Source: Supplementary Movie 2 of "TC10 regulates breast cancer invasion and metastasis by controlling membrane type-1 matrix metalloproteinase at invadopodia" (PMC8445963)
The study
The authors ask whether TC10, a relative of Cdc42, has a role at invadopodia, the actin-rich protrusions with which cancer cells degrade extracellular matrix, and in invasion and metastasis. MT1-MMP is a transmembrane protease that degrades matrix at invadopodia.

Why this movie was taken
It is part of the basic live description of where TC10 is in the cell, alongside MT1-MMP. Living rat mammary adenocarcinoma MTLn3 cells express three tagged proteins, with no knockdown or drug stated. Three panels show the same field: left, mtagBFP2-cortactin (grey), the marker used to denote invadopodia; middle, wild-type mNeonGreen-TC10 (green); right, MT1-MMP-mCherry (orange). TIRF microscopy, 60x, with illumination reaching about 360 nm from the coverslip. One frame every 10 s; the printed clock (h:min:s) runs from 00:00:00 to 01:00:00. Scale bar 5 µm.

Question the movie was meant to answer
How are TC10 and MT1-MMP distributed near the coverslip over time, how do they move, and how do their positions relate to each other and to cortactin?

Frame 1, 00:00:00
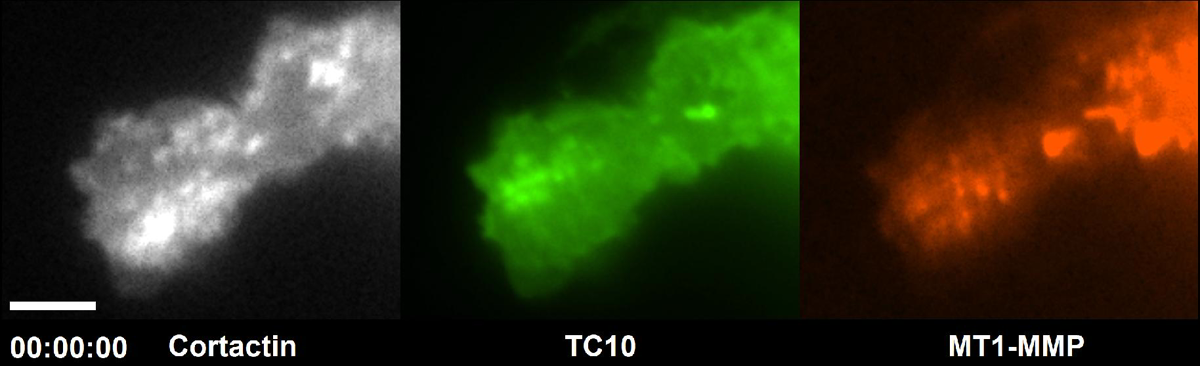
An MTLn3 carcinoma cell is pressed against the coverslip, and TIRF reports only proteins at its ventral membrane or on organelles just above it. Invadopodia arise there from actin cores rich in cortactin. From other work, MT1-MMP is endocytosed and recycled [PMC6599030], travels in late endosomes and reaches the surface by exocytosis [PMC4764922], where it cleaves matrix. TC10 is a lipid-anchored switch that, in other cells, sits on plasma membrane and vesicles and helps vesicles fuse through the exocyst [PMC3817099]. The movie asks whether the two proteins share carriers, and whether those carriers meet cortactin sites.

At the start, TC10 already occupies two pools: a continuous sheet outlining the lobe, neck and broader body, as expected for plasma membrane, and brighter compartments. One, near the neck, is a rod about 2 µm long with a thicker end, probably a tubular endosome or two touching vesicles. MT1-MMP has an elongated structure at nearly the same place, but cortactin has no matching peak. A separate MT1-MMP body in the neck nearly coincides with a compact cortactin punctum and has little extra TC10, so the overlap is partial. A brighter cortactin cluster lies in the cell body, with no clear TC10 peak. In the lobe, TC10 streaks and MT1-MMP spots share a region near broad cortactin patches. Cortactin also marks other cortical actin, so a single frame cannot identify mature invadopodia or show delivery.

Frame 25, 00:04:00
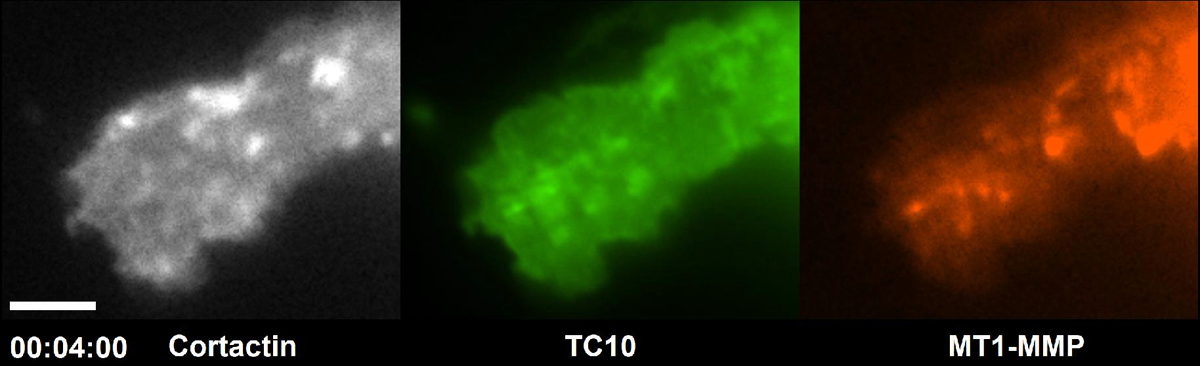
The lobe's actin reorganises within minutes, and this separates two cortactin populations. The broad patch on its lower side shifts toward the neck and fades, while the opposite patch condenses against the margin as the notch at the neck fills in and the lower edge becomes indented. Such turnover fits ruffling cortical actin. The compact cortactin punctum in the neck instead holds its place throughout, making it a better invadopodium candidate, as does the brighter cluster in the cell body. The neck's MT1-MMP body stays on its punctum, still without a matching TC10 peak.

The TC10 rod and its MT1-MMP counterpart vanish together between 0:40 and 0:50, supporting a shared carrier; movement out of the TIRF layer or fusion could explain the loss. At 1:20 a small MT1-MMP spot with only faint TC10 appears next to the persistent body and is on its tipward side by 1:50, so carriers pass this site within a micrometre or so without stopping. By 3:19, TC10 and MT1-MMP coincide at a new neck spot and roughly overlap in a streak near the lobe tip. Meanwhile, the row of MT1-MMP spots in the lobe outlasts the fading cortactin patch, so that patch probably does not hold them.

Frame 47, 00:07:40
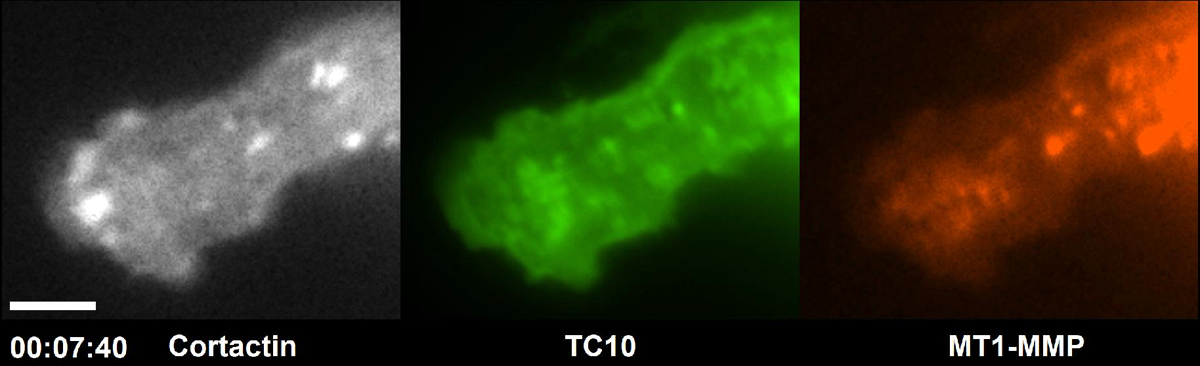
TC10 and MT1-MMP now appear to travel together on discrete carriers, strengthening the shared-compartment idea. By 4:39 a spot rich in both lies just tipward of the persistent MT1-MMP body, and by 5:50 a co-labelled spot sits about 2 µm nearer the opposite margin, probably the same endosome transported along the cytoskeleton. By 6:29 there are two MT1-MMP spots; the one nearer the body has the clearer TC10 peak. That MT1-MMP spot is lost by 7:10, and a co-labelled spot appears about 1 µm neckward at 7:40, so a carrier stays visible here for only tens of seconds before it moves on, fuses or sinks. None of these has a cortactin peak, while the persistent body stays on its cortactin punctum: neither frames delivery.

Meanwhile the broad upper-margin cortactin patch breaks up by 4:39, leaving one focus, and cortactin gathers into bright foci at the lobe tip as that edge advances about 1 µm. This fits branched actin driving protrusion; the lobe's TC10 and MT1-MMP clusters sit behind it. At the neck's lower edge, a cortactin punctum intensifies near a pre-existing large MT1-MMP compartment, possibly a maturing invadopodium.

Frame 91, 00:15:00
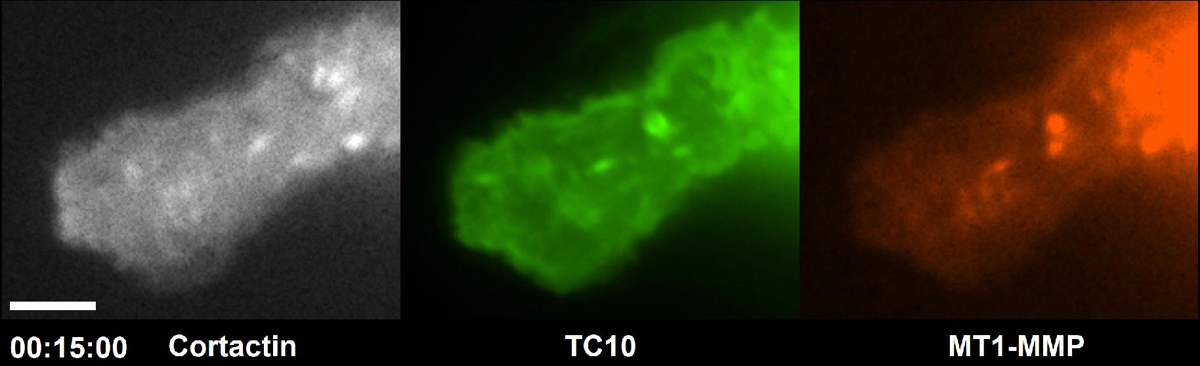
The neck of the cell is now the busiest trafficking zone, with TC10 and MT1-MMP repeatedly sharing mobile endosomes around the persistent, cortactin-associated MT1-MMP body. One co-labelled compartment drifts about 2 µm tipward along the upper side of the neck between 8:40 and 12:40. A smaller one lies on the neckward side of the body at about 9:00, within 1 µm of it at 10:20, and a shared streak lies tipward by 11:20, probably the same carrier skirting the site. By 13:49 MT1-MMP forms a thin chain from the body toward the lobe with TC10 along it, and a co-labelled rod lies on this path at 15:00. Tubulation and passing carriers both fit, so exchange with the cortactin site is plausible but not shown. At 15:00 a larger, ring-like TC10 compartment filled with MT1-MMP lies near the upper margin, perhaps an endosome enlarged by fusion. The body itself still lacks a matching TC10 peak.

In the lobe, the tip edge creeps forward by roughly another 0.7 µm until about 14:00 and then starts to fall back. Its cortactin foci weaken without disappearing, so branched actin probably still drives ruffling there. The lobe's TC10 and MT1-MMP clusters thin out, while both neck cortactin puncta persist, strengthening their invadopodium candidacy.

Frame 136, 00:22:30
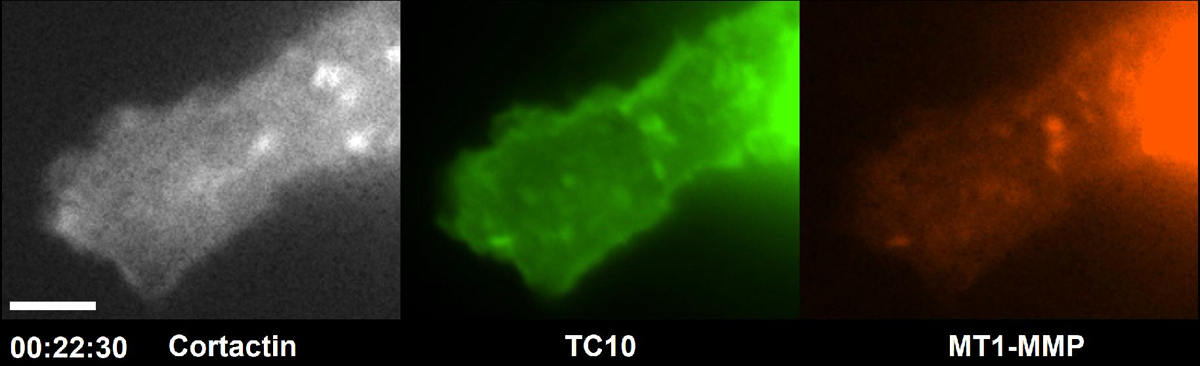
The cell sends a wave of TC10/MT1-MMP carriers through the lobe, then the region near the coverslip largely clears. Shared streaks appear in the mid-lobe at 16:20 and 17:30, when bright co-labelled compartments rise from about one to four or more at a time; scattered spots follow at 18:40 and a bright co-labelled compartment nearer the tip at 19:59. One shared carrier lingers by the lower margin from about 16:40 to 20:00. By 22:30 about one bright carrier is left, a co-labelled streak near the lower tip edge without its own cortactin peak. TC10's membrane sheet persists, so bleaching alone is unlikely; carriers probably moved deeper or away, while fusion remains possible.

In the neck, the large shared compartment near the upper margin is still prominent at 19:59 but its TC10 is dimmer afterwards, consistent with fission or departure from the TIRF layer. MT1-MMP remains on the stationary cortactin punctum but its contrast there has begun to fall; cortactin there dips near 18:30 and recovers by 22:30. TC10 peaks flank it rather than clearly marking it. The tip edge keeps moving and keeps its cortactin foci as the lobe's lower margin draws into a point, so both neck puncta outlast repeated ruffling.

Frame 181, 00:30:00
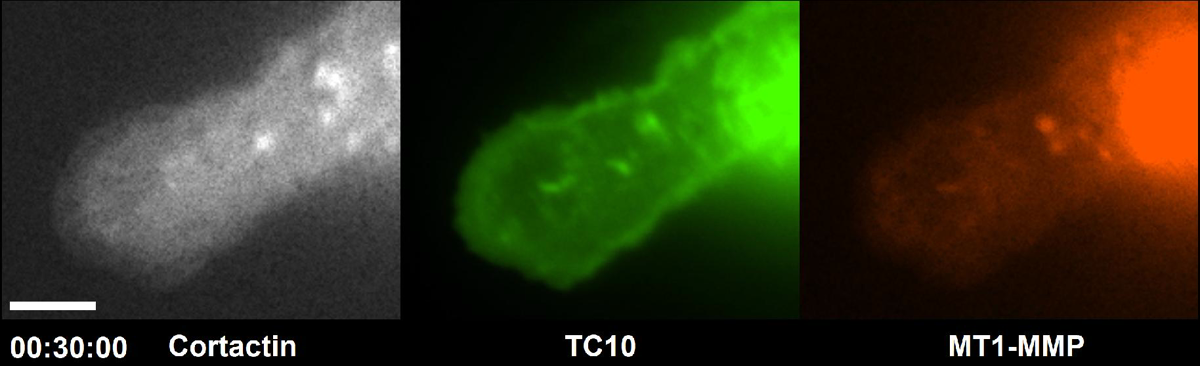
The lobe stops ruffling while TC10/MT1-MMP traffic continues beneath it. Its tip edge slows abruptly at about 24:00, from roughly 0.5 to 0.1 µm/min; the last cortactin tip foci fade after 26:20 and the ragged margin becomes smooth and rounded. TC10 still lines that margin, consistent with a plasma-membrane pool that does not need bright cortactin foci.

A shared tubule about 2 µm long appears at the neck at 23:50 and runs about 6 µm tipward along the upper margin in just over a minute, bends inward at 25:00, then slides about 2.5 µm back neckward by 26:20. Such reversals fit opposing microtubule motors. A co-labelled compartment stays near the tip until 27:30. By 30:00 TC10 marks a curved mid-lobe tubule with faint MT1-MMP, while a nearby TC10 compartment has no clear MT1-MMP peak, so cargo content varies.

In the neck, a co-labelled carrier meets the stable cortactin punctum at 27:30, crosses it and is over 1 µm beyond it 20 s later. This is the closest approach so far, but it leaves no lasting rise in MT1-MMP, which persists there as a fainter focus. Cortactin there is compact and brighter by 30:00. The lower neck punctum fades at about 28:00, weakening its case as a long-lived invadopodium; it may be disassembling.

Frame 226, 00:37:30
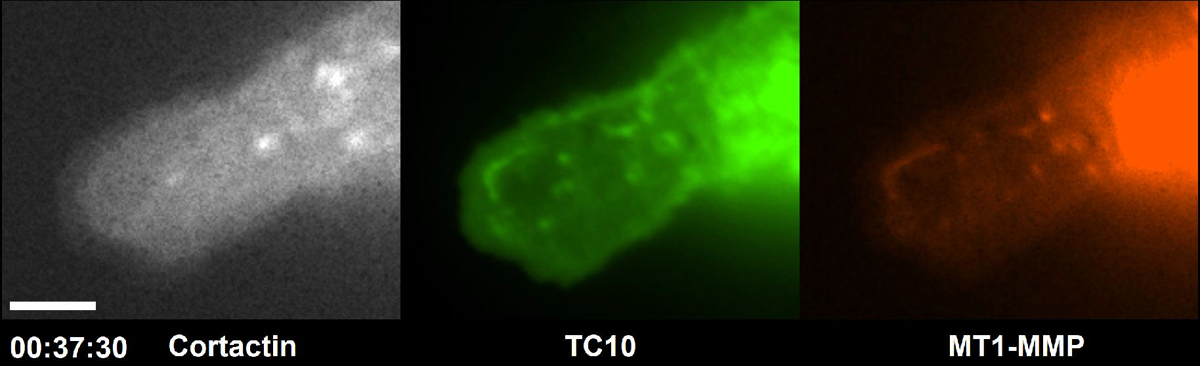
The neck compartment extends a long tubule carrying both TC10 and MT1-MMP, pinches it off and sends it to the lobe tip, showing that these proteins share tubular as well as vesicular carriers. Round until 33:40, it has a strand by 34:40 that is about 5 µm long by 35:00 and runs along the upper margin. Ten seconds later the strand is free of the compartment; its rear end moves tipward at about 0.2 µm/s, and by 36:00 the tubule is bent behind the lobe tip, where it persists at 37:30. Motors pulling along microtubules would do this; in other cells they extend endosomal tubules [PMC8047104]. No bright cortactin focus awaits it; a small cortactin punctum appears several micrometres behind it at 36:20, then dims.

At the stable neck punctum, cortactin reaches its brightest so far, and TC10 gathers around it: a faint arc by 32:29, a broader one by 33:40, and a ring about 1.5 µm wide by 37:30 with cortactin near its dimmer centre. MT1-MMP keeps a small focus there plus a crescent on the neckward side, so the surrounding membrane carries both. Encircling membrane or an adjacent endosome would both fit. The lower neck punctum partly rebrightens in place, so its fading was not complete disassembly.

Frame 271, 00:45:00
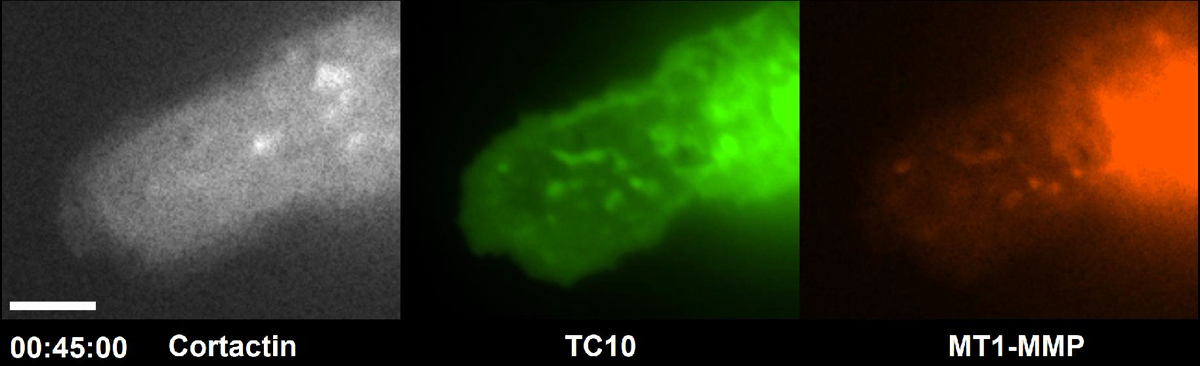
The cell now remodels its shared endosomes in the lobe and neck, with TC10 and MT1-MMP staying together as tubules form and break up. The bent tubule behind the tip shortens by 38:40 to a compact co-labelled spot that lingers to 45:00. It probably retracted or lost part of its membrane; a wholesale fusion would more likely disperse it. A shared tubule about 3 µm long appears mid-lobe by 41:20 and persists. Nearer the neck's lower side, MT1-MMP streaks give way to a longer, branched co-labelled tubule at 42:30, shorter but still branched at 43:39 and separate spots by 45:00. Fission, perhaps with motor pulling, would explain this sequence.

These tubules have no cortactin peaks, and the branched one passes over 2 µm from the stable neck punctum. TC10 stays gathered at that punctum throughout, its brightest part about 0.5 µm from the cortactin peak and overlapping it by 41:20, so this is lasting enrichment rather than a passing carrier. MT1-MMP there remains a weak focus centred on cortactin. Cortactin itself declines by about a third, while the cell-body cluster holds nearly level, so this site's actin is probably thinning. The lower neck punctum also fades again.

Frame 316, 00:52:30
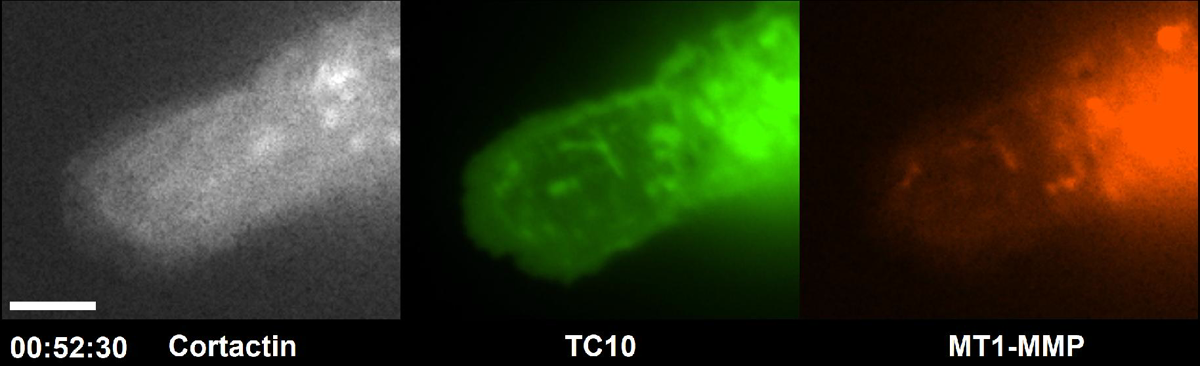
The cell brings a large TC10/MT1-MMP endosome close to the stable neck punctum, then abruptly loses its MT1-MMP signal while TC10 remains. The endosome appears at 46:50, shows a thin shared tail toward the lobe at 47:00, and by 47:30 is a curved body about 2 µm long, rich in both proteins, roughly 1 µm from the cortactin peak. It thins slowly until 48:50; within the next 10 s its MT1-MMP vanishes, whereas TC10 drops less and leaves a cap under 1 µm from the punctum that is still there at 52:30. Exocytosis would fit this speed, but so would rapid departure of the MT1-MMP-bearing part; no spreading signal and no gain of MT1-MMP on the punctum is seen, so delivery remains possible but unproven. Cortactin there stays weaker than before this interval, as does the cell-body cluster, so dye loss may contribute.

Over 2 µm away, the lower neck cluster stays co-labelled while alternating between spots and branched shapes, so it remodels without dispersing. In the lobe, the long tubule breaks into shorter pieces by 47:30; a straight TC10 tubule with partial MT1-MMP and a shared streak near the tip are present at 52:30, again without cortactin peaks. A nearby TC10 compartment has little MT1-MMP, so sorting still varies. A large MT1-MMP body in the cell body lacks an equally distinct TC10 peak.

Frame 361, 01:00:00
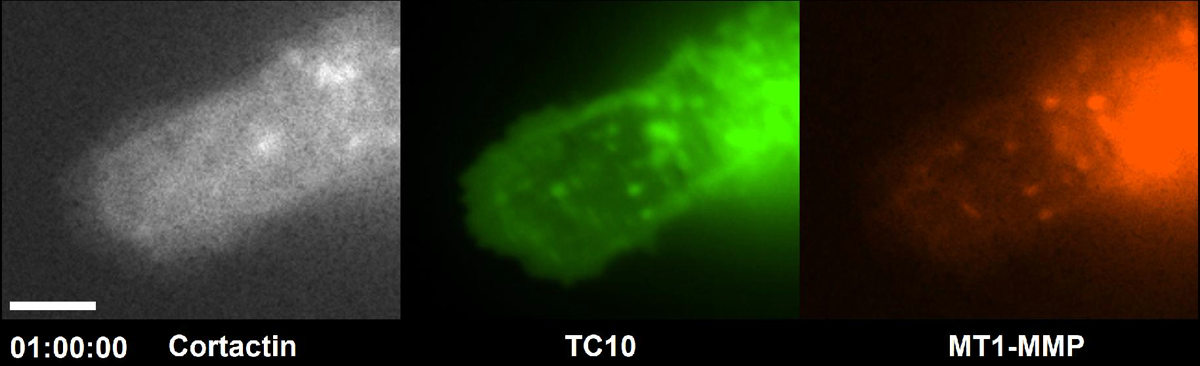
The cell breaks its long shared tubules into small carriers, while TC10 membrane stays wrapped around the stable invadopodium candidate. The straight lobe tubule is gone by 53:40, and the lower neck cluster becomes mostly compact spots. Several of these, at 1:00:00, still carry both TC10 and MT1-MMP without cortactin peaks, as fission would produce; an MT1-MMP-poor TC10 compartment in the mid-lobe until about 57:00 again shows that cargo varies.

At the stable neck punctum, TC10 persists as a cap about 0.8 µm from the cortactin peak. By 55:10–57:30 it has arms that straddle the punctum, leaving cortactin in a relative TC10 gap, and the cap remains at 1:00:00. MT1-MMP keeps only a faint focus there, while a brighter MT1-MMP spot sits about 1 µm to the neckward side near 56:20–57:30 without merging visibly. TC10 enrichment therefore does not require a bright MT1-MMP carrier. Folded ventral membrane or a docked endosome would both fit. Cortactin stays in place but weaker than at its mid-hour peak.

Near the upper margin, a larger MT1-MMP body extends at 57:00 and a separate spot lies beside it by 57:30 and persists, probably by splitting. Over the hour, the two proteins often travel together and pass near this site, but no delivery is resolved.

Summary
This MTLn3 cell keeps TC10 in two pools: a persistent ventral plasma-membrane sheet, and mobile endosomes that often also carry MT1-MMP. Cortactin reports a separate actin system. In the lobe it forms short-lived patches and tip foci that fit ruffling until about 24:00–26:00, when the edge slows abruptly and becomes smooth. In the neck, one cortactin punctum holds its place for the hour, the best invadopodium candidate in the lobe and neck; a lower neck punctum fades at about 28:00 and only partly recovers. A cortactin cluster in the cell body also persists.

Shared carriers move around these sites throughout. They sweep the lobe at 16:20–20:00, run out and back along the upper margin at 23:50–26:20, pinch off a tubule about 5 µm long that reaches the lobe tip by 36:00, rearrange as branched tubules at 41:20–45:00, and become mostly compact spots by 1:00:00, probably through fission. MT1-MMP sits brightly on the stable punctum early, then fades to a weak focus by about 25:00. TC10 only flanks it at first, arcs over it from 32:29, rings it by 37:30 and stays beside and around it to the end. In other work, exocytosis from endosomes supplies surface MT1-MMP [PMC4764922]; no fusion is proven here.

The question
The movie answers this partly. It clearly shows that TC10 lies along the ventral membrane and on vesicles and tubules, and that many of these carry MT1-MMP and move with it (5:50, 15:00, 35:00, 45:00, 1:00:00). About 40% of detected MT1-MMP spots have a TC10 peak within 0.35 µm, against under 10% by chance, rising from a quarter early to nearly half later. Overlap is incomplete: some TC10 compartments have little MT1-MMP (30:00, 52:30), and the early MT1-MMP body on cortactin lacks a TC10 peak (7:40). Most bright shared carriers have no cortactin peak. Two meet or nearly meet the stable punctum: one crosses it at 27:30–27:50, and one sits about 1 µm away from 46:50 until its MT1-MMP vanishes within 10 s at 49:00, leaving TC10 behind. The movie does not show whether either delivers MT1-MMP there, whether TC10 drives carrier movement, or whether this punctum degrades matrix. It follows part of one cell.

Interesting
First, the lobe's longest shared tubules appear after its ruffling stops (24:00–45:00). Branched actin helps cut endosomal tubules in other cells, but endosomes and ruffles use different Arp2/3 activators, WASH and WAVE [PMC8047104], so the loss of ruffles need not mean weaker scission; reduced crowding near the coverslip could simply make tubules easier to see. Confidence is low. Acute Arp2/3 inhibition or WASH loss, with tubule lengths measured, would test this.

Second, the stable punctum changes in order: MT1-MMP fades (about 15:00–25:00), cortactin strengthens to a peak near 34:00, and TC10 gathers around it and stays. This could reflect invadopodium maturation, or an endosome that happens to dock. I am fairly sure of the sequence, but not its meaning. Fluorescent matrix, a pH-sensitive MT1-MMP tag and faster imaging could relate it, and the 49:00 loss, to exocytosis and degradation.

Third, relative to the lobe, the cell body brightens about 2.7-fold for TC10 and at least as strikingly for MT1-MMP by 30:00–35:00, where a broad glow replaces discrete MT1-MMP compartments. Endosomes may have gathered there, or the body may have settled closer to the coverslip. Saturation hides detail, whole-frame brightness is nearly constant as if rescaled, and glow also grows outside the cell edge, suggesting light from above the TIRF layer. The ratio change is clear, its cause uncertain. Confocal stacks with a membrane reference would separate these.

